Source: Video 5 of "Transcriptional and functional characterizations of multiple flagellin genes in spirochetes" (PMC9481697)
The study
The authors work with the oral spirochete Treponema denticola, whose flagella lie in the periplasm, between outer membrane and cell cylinder. The filaments contain FlaA and three flagellins, FlaB1, FlaB2 and FlaB3. Each gene was replaced by an erythromycin resistance marker, and the mutants were compared with wild type.

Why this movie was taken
It belongs to a set of five that appears to cover wild type and the mutants ΔflaA, ΔflaB1, ΔflaB2 and ΔflaB3. The caption does not name the strain; from the order in the text, Video 5 is probably ΔflaB3, but this is not certain. Live bacteria are seen by dark-field microscopy, as bright objects on black; there is no fluorescent marker. For tracking, the paper mixed cells with methylcellulose (1% final) and recorded up to 30 s; this clip was probably made that way. Single panel, with printed X and Y axis arrows labelled 30.00 µm. No clock is printed and the frame interval is not given.

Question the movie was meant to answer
Do cells of this strain move, and if so, how and how fast?

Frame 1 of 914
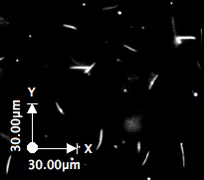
These spirochetes swim with motors hidden inside the cell. In *Treponema denticola*, periplasmic flagella are anchored near both poles, lie between the outer membrane and the cell cylinder, and overlap mid-cell. In spirochetes generally, rotating these filaments against the cylinder makes the body roll and undulate, and that pushes it through viscous fluid; methylcellulose, probably present here, gives the body something to push against. Directed swimming needs the motors at the two ends to be coordinated, and the filament must be stiff enough to transmit torque. This filament is built from FlaA and three FlaB flagellins, so the experiment asks whether a cell lacking one of them (probably FlaB3 here, though the strain is not stated) can still swim, and how fast.

At the start, most cells lie singly, as slender, straight or gently curved bodies roughly 8–15 µm long, so they have kept the elongated form of the species. A few meet in bright V- or T-shaped groups, where cells either adhere or merely cross. Fainter, blurred cells lie out of focus, so the population occupies some depth. The small round points could be debris, vesicles or rounded cells. One frame cannot show whether any motor is turning; displacement along a cell's own axis would be the evidence for swimming.

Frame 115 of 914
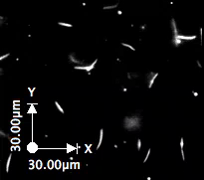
Several cells are swimming, so their periplasmic motors can still turn torque into thrust. The cell at upper left and the slender cell at lower right each travel 3–4 µm along their own axes, a cell at the left edge advances about 4 µm into view, and a small cell beside the lower-right swimmer gains about 2 µm. They head in different directions, while most of the small particles shift by less than 1 µm, so drift cannot explain them. If the clip is about 30 s long, the faster cells swim at roughly 1 µm/s.

The thin cell above centre arches and straightens regularly, about once every 50 frames (1.7 s on the same assumption), while creeping forward just over 1 µm. Such a cycle fits a bent body rolling under flagellar torque, so its motors are probably turning although little of the rotation becomes progress.

In the central group, one arm's free end draws about 3 µm toward the junction while the tip of the other advances about 2.5 µm, so cells are probably sliding past each other, or one bent cell is threading through. The curved cell beside the scale arrows barely moves, perhaps because it is stuck, its motors are uncoordinated, or they are idle.

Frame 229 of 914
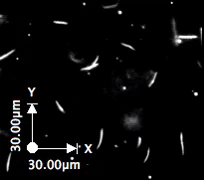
The leading swimmers keep going the same way, so their motors are sustaining thrust without a visible reversal. The upper-left cell, the slender lower-right cell and the cell entering at the left edge advance another 3.5–5 µm, again near 1 µm/s if the clip lasts 30 s. As the lower-right cell advances, a bright spot on it stays almost fixed in space, then fades. This could be a bend through which the body threads like a corkscrew, or a particle it passes.

Rotation and thrust come apart in other cells. The thin cell above centre keeps arching and straightening about every 55 frames (1.8 s), almost its earlier rhythm, but gains less than 1 µm. Its body is probably still rolling while slipping in the fluid, rather than idling. The small cell beside the lower-right swimmer, which had been moving, now stands almost still.

In the central group, one arm withdraws about 4 µm while a new end emerges beyond the junction beside the upper arm. This supports two cells sliding past each other rather than one bent cell, and argues against tight adhesion. The curved cell beside the scale arrows remains in place and the right-of-centre cell bows one way and back without advancing, so motility varies between cells.

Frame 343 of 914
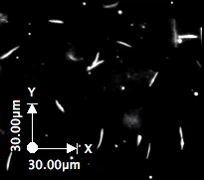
More cells now turn flagellar rotation into thrust. The thin cell above centre, still switching between arched and nearly straight, advances steadily by about 3 µm along its axis. Its bend cycle has not quickened; it lengthens to roughly 2.3 s if the clip lasts 30 s. Faster motors therefore do not explain its start: each turn of the body now carries it well over 1 µm instead of about a third of that, so it has probably gained traction in the fluid or better coordination between its ends. The small cell near the lower-right swimmer also restarts and gains about 3 µm, while the three earlier swimmers keep their headings and cover 3–4 µm, with no visible reversal.

In the central group, one cell slides about 4 µm past its partner, its rear nearly reaching the partner's lower end. The partner's own tip advances a little over 2 µm on a steeper heading, so both cells are swimming. The sliding cell keeps pace with free swimmers, so contact does not measurably brake it.

On the lower-right cell, a bright spot again stays almost fixed as the body passes, still compatible with threading or a particle. The curved cell beside the arrows stays put, and the right-of-centre cell flexes with little progress.

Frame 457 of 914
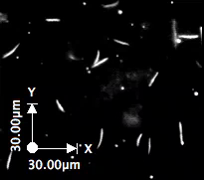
The swimmers are still converting flagellar rotation into forward thrust without reversing, but speed now differs more between cells. The lower-right cell and its small neighbour each gain a little over 3 µm, about 0.9 µm/s if the clip lasts 30 s. The upper-left cell manages about 2.5 µm, the left-edge and thin upper-centre cells only about 2 µm. Weaker torque, poorer traction or changing coordination between the two ends could explain this. In the thin cell the arch-and-straighten cycle also lengthens, from about 2.3 to 2.7 s, so slower rolling probably accounts for part of its loss.

In the central group, the sliding cell advances another 3 µm, its rear now near its partner's lower end, and leaves behind a particle that looked like part of that end. The partner's free tip shifts only about 1 µm. On the lower-right cell, the fixed bright spot now sits at the trailing end, so a passed particle looks more likely than a threading bend.

The short, bright cell left of the small swimmer lengthens in place into a slender curve, probably by tilting into the focal plane. The curved cell beside the arrows and the right-of-centre cell make no progress, though the latter still bows from one side to the other.

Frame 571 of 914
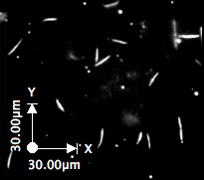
The motors still drive cells forward without visible reversal, and thrust within a single cell proves changeable. The left-edge cell, slow in the last interval, straightens from a shallow arc and covers 3–4 µm, about 0.9–1 µm/s if the clip lasts 30 s. Its slowdown was therefore temporary, which fits changing coordination or traction better than a fixed torque defect. The lower-right cell and its small neighbour keep near 0.9 µm/s. The upper-left cell goes the other way, falling from about 0.7 to a little over 0.4 µm/s, half its starting speed, and the thin upper-centre cell also drops to about 0.4 µm/s.

In the central group, both cells now advance about 2 µm in diverging directions, and their joined ends come apart. Contact was therefore loose, and each cell is pulled clear by its own motility. The lower-right cell draws away from the bright spot at its rear, further supporting a particle.

The short, bright cell left of the small swimmer changes its curve and its brighter end while gaining only about 1 µm, so a bent body is probably rolling with poor thrust. The right-of-centre cell also flexes without progress, and the curved cell beside the arrows stays put.

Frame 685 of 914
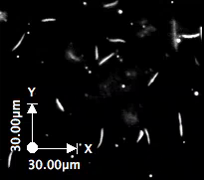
The motors keep driving the same cells forward without visible reversal, but thrust remains very uneven. If the clip lasts 30 s, the left-edge cell is now fastest, covering about 4 µm (1.1 µm/s) while it bends again into a shallow arc. An arc is therefore not what slowed it earlier. The small lower-right swimmer holds near 0.9 µm/s as it arches, its larger neighbour falls to about 0.7 µm/s, and the upper-left cell stays at only about 0.4 µm/s.

In the central group, the lower cell moves about 3 µm and opens a clear gap from its partner, which gains about 1.5 µm, so they have parted by their own motility.

The thin upper-centre cell passes from an arch to a gentle S while advancing just under 2 µm. One bend cycle now takes about 2.7 s, against 1.7–1.8 s at the start, and carries it roughly 1.3 µm. It therefore seems slow mainly because it rolls slowly, not because each turn slips. The short bright cell changes from a rod to a hook to a club shape for only about 1 µm, which fits a bent body rolling slowly. The curved cell beside the arrows and the right-of-centre cell still make no progress; the latter's flexing is where slip, or poor coordination between the ends, is most likely.

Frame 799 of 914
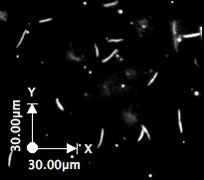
The motors keep most of the same swimmers moving forward, and no reversal is visible. If the clip lasts 30 s, the left-edge cell covers about 3 µm (0.85 µm/s) and turns slightly as its front reaches a particle. The two cells of the former central group gain about 3 and 2 µm on separate headings. The larger lower-right cell slows further, to about 0.6 µm/s. The upper-left cell edges up to about 0.5 µm/s, still little more than half its starting speed, and takes about 2.5 s per bend cycle, longer than the 1.6–2 s seen when it was fast. Its motors probably turn the body more slowly now.

The small lower-right swimmer overtakes the short bright cell, its front projecting past that cell's tip after another 3 µm or so. Either the two touch without sticking or they cross at different depths. The short cell goes from club to hook to nearly straight but gains only about 1 µm. The thin upper-centre cell also straightens, for about 1.5 µm of advance. Both still fit bodies rolling slowly.

The right-of-centre cell and the curved cell beside the arrows again stay put, so this strain is motile, but unevenly.

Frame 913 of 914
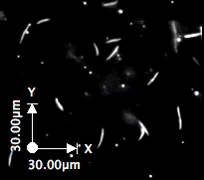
The motors sustain the same uneven swimming to the end of the clip, still without a visible reversal. If the clip lasts 30 s, the left-edge cell moves about 4 µm (roughly 1 µm/s), sliding past a particle that stays behind, so contact neither stops it nor drags the particle along. The small lower-right swimmer covers about 3 µm (0.8 µm/s) along the short bright cell, which stays almost in place; their changing overlap fits sliding past, or crossing at different depths, rather than firm adhesion. The larger lower-right cell gains about 2 µm.

In the former central group, the lower cell gains 2–3 µm and steepens its heading, while its partner slows to about 0.5 µm. The upper-left and thin upper-centre cells bend or straighten but gain only 1–1.5 µm, and the two stalled cells remain in place.

This strain therefore swims, slowly and unevenly. If it is ΔflaB3, filaments lacking FlaB3 can still produce thrust; judging any speed defect requires the wild-type movie.

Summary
Each *T. denticola* cell carries its motors inside the outer membrane. Flagella anchored near both poles rotate against the cell cylinder, and in spirochetes generally the resulting rolling and undulation pushes the cell through viscous fluid (PMC7225975). From frame 1 to 913 at least seven cells travelled along their own axes on different headings, while most particles drifted only about 1–4 µm. The four swimmers followed at every second frame never backed up. Thrust varied: the left-edge and lower-right cells covered about 25–29 µm, while the thin upper-centre cell covered about 12 µm. The upper-left cell fell to about half its starting speed after frame 457 and stayed slow. Swimmers arched and straightened in regular cycles of about 1.6–3 s, which fits rolling. The thin cell and the small lower-right cell both stood nearly still between about frames 60 and 230, then started. The central pair slid past each other, separated by frame 685 and continued on their own headings. The curved cell beside the arrows and the right-of-centre cell made no clear progress, although the latter kept flexing. If the clip lasts 30 s, frame 457 is near 15 s.

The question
The movie answers the question largely. This strain clearly moves: frames 1, 229, 457, 685 and 913 show sustained displacement along the body axis, beyond drift, in one direction, with periodic bending that fits rolling. Assuming 30 s, net speeds of the main swimmers are about 0.4–1 µm/s, with short intervals near 1.1 µm/s; other cells barely move. All five movies have almost the same number of frames, which fits a common 30 s length. On that basis Video 1, probably wild type, contains cells sustaining 1–2 µm/s and one crossing at about 11 µm/s, whereas the fastest sustained swimmers in Videos 2–4 reach only about 0.3–0.6 µm/s. Other work gives about 6 µm/s for *T. denticola* in 1% methylcellulose (PMC7225975). So this strain appears slower than Video 1 but the least impaired of the others. If it is ΔflaB3, FlaB3 is not essential for thrust but may help speed. One field per strain, an unstated frame interval and unconfirmed strain names keep this provisional.

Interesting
1. Six of seven main swimmers turn the same way, counterclockwise as displayed, by roughly 30–60° between frames 1 or 229 and 913; the large lower-right cell stays straight. Stalled cells turn little and not in that direction, so the image itself is not rotating. In Video 1, tracked cells turn both ways, so a shared sense is not a fixed habit of the species under these conditions. Chiral body rotation near one surface could cause it here, though local flow might contribute. I am fairly sure of the turning, not its cause. Tracking at different heights above the glass would test it.

2. Speed can change by two routes. The thin cell bent at nearly the same rate before and after it started, but advance per bend cycle rose from about 0.4 to 1.3 µm, which points to a gain in traction or coordination. The upper-left and lower-right cells slowed while their cycles also lengthened, keeping roughly 1.1–1.7 µm per cycle where this was measurable, which points to slower motors. This assumes one bend cycle is one turn; confidence is moderate. High-speed imaging of both ends, with varied methylcellulose, could test it.

3. Swimmers touch or cross without sticking; the central pair parts by frame 685. Adhesion may be weak here, or cells may lie at different depths. Confidence is moderate; three-dimensional tracking would test it.

